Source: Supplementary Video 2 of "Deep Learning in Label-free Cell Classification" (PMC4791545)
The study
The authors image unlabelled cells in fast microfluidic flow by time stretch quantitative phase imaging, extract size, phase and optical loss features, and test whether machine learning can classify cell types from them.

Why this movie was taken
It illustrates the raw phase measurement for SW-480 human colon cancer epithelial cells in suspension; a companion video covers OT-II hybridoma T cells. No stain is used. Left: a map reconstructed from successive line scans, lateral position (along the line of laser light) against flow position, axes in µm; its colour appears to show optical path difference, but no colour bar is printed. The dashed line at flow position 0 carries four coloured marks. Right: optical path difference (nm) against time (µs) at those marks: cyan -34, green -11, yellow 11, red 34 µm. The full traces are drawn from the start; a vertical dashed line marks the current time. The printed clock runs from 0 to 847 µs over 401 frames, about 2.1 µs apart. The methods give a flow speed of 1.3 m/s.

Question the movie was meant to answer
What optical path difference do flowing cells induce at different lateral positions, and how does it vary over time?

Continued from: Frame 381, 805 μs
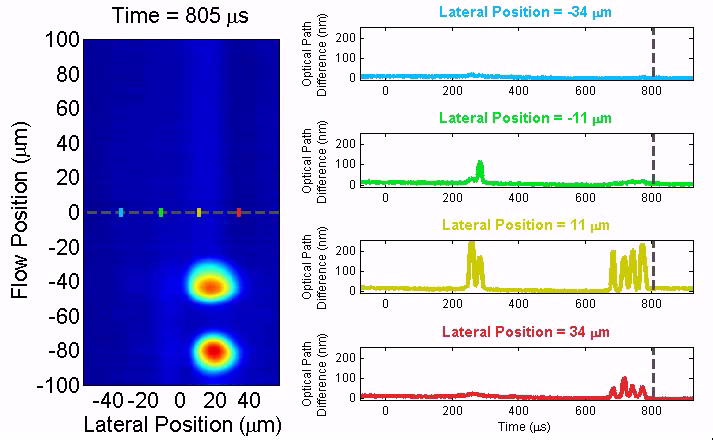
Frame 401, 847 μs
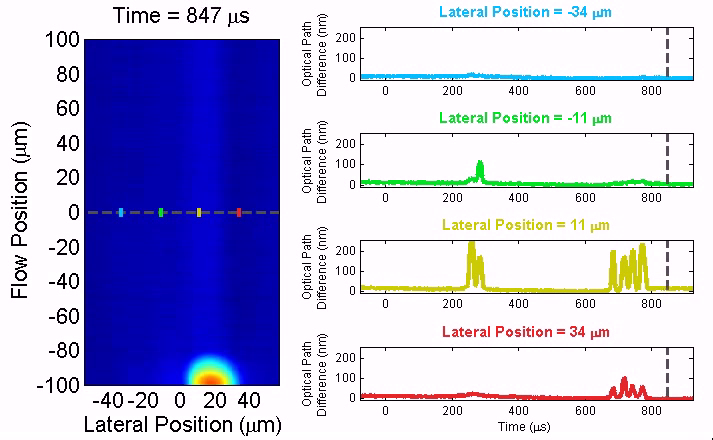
None of the SW-480 cells visibly changes as flow clears the train: the third cell leaves the imaged stretch by about 828 µs, and the fourth is half out at 847 µs, at the same 1.3 m/s. Only medium follows for about 180 µm, so this train really does end at four. The faint strip in their lane runs evenly through that medium without fading with distance from the cells, which further favours a baseline offset over shed material.

Across the recording, six suspended cells each delay light most centrally and less toward their edges, by about 170–250 nm or more at 11 µm, while −34 µm records no distinct cell. Delay at one position therefore mixes a cell's thickness and packing with its lane. Footprint, central delay and symmetry vary even within this one line, so classification probably needs several whole-cell features measured over many cells. Whether adhesion, flow or chance grouped these six remains unresolved.

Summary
Suspended SW-480 cells delay light because their protein, nucleic acid and lipid raise the refractive index above the medium's, so optical path difference reports approximately dry mass along each light path. Over 847 µs, about 1.1 mm of stream passes at 1.3 m/s, and the signal changes because flow carries cells through the line. No growth or active shape change can be followed, since each cell is recorded once, at the scan.

Only medium crosses until about 250 µs. Two rounded cells then pass, centred near 260 and 285 µs, and clear the line by about 294 µs. A cell-free stretch of roughly 0.5 mm follows. Four more cells cross near 684, 717, 743 and 772 µs, sharing nearly one lateral lane but separated by medium, and the last clears by about 784 µs. Each cell delays light most near its middle and less toward its edges, although the fourth is uneven from front to rear.

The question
At 11 µm, all six cells give brief peaks of about 170–250 nm, each lasting about 15–20 µs; the first reaches the axis limit. At −11 µm, only the second cell gives a distinct peak, about 115 nm; the first adds about 20 nm, and a broad swell of 10–15 nm accompanies the last four. At 34 µm, only the last four give peaks, about 50–100 nm. At −34 µm there is no real peak, only rises of 10 nm or less in step with some cells, probably optical spread or reconstruction error. Between passages, signals return near baseline, with drift of about 10 nm.

The movie answers clearly for these four positions: maps at 294 and 732 µs show which marks the cells cross, and the traces give the values. It answers only partly for whole cells, because their centres pass between marks and the map lacks a colour scale.

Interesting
First, in the four-cell train, wider cells have lower central delays (732 µs) but up to about a third more total delay than the compact leader. They probably hold somewhat more dry mass in a flatter or less densely packed body; focus could exaggerate the pattern. The first pair does not follow this trend: its wider cell has about the same central delay and about 20% more in total. Independent volume measurements, osmotic shifts and refocusing could separate packing from focus.

Second, the fourth cell has a thinner or more dilute rear shoulder, while its neighbours look nearly symmetrical front to back. Uneven rounding or a broad bleb is plausible, with low to moderate confidence; rotation or an overlapping small cell remains possible. Imaging the same cell repeatedly, with membrane and actin labels or a myosin inhibitor, would test this.

Third, the cells travel in groups of two and four, with neighbours 33–44 µm apart, whereas six T cells in the companion movie are at least 70 µm apart. Residual adhesion between epithelial cells would fit, but so would a denser sample, flow or chance. The shared lane does not help decide, because a closely related instrument uses sheath fluid to line cells up (PMC6668572), and medium between the cells argues against tight clumps. Confidence is low with six cells. Spacing should be measured over thousands of cells while varying concentration, flow rate and adhesion, for example by chelating calcium, with beads as a control.

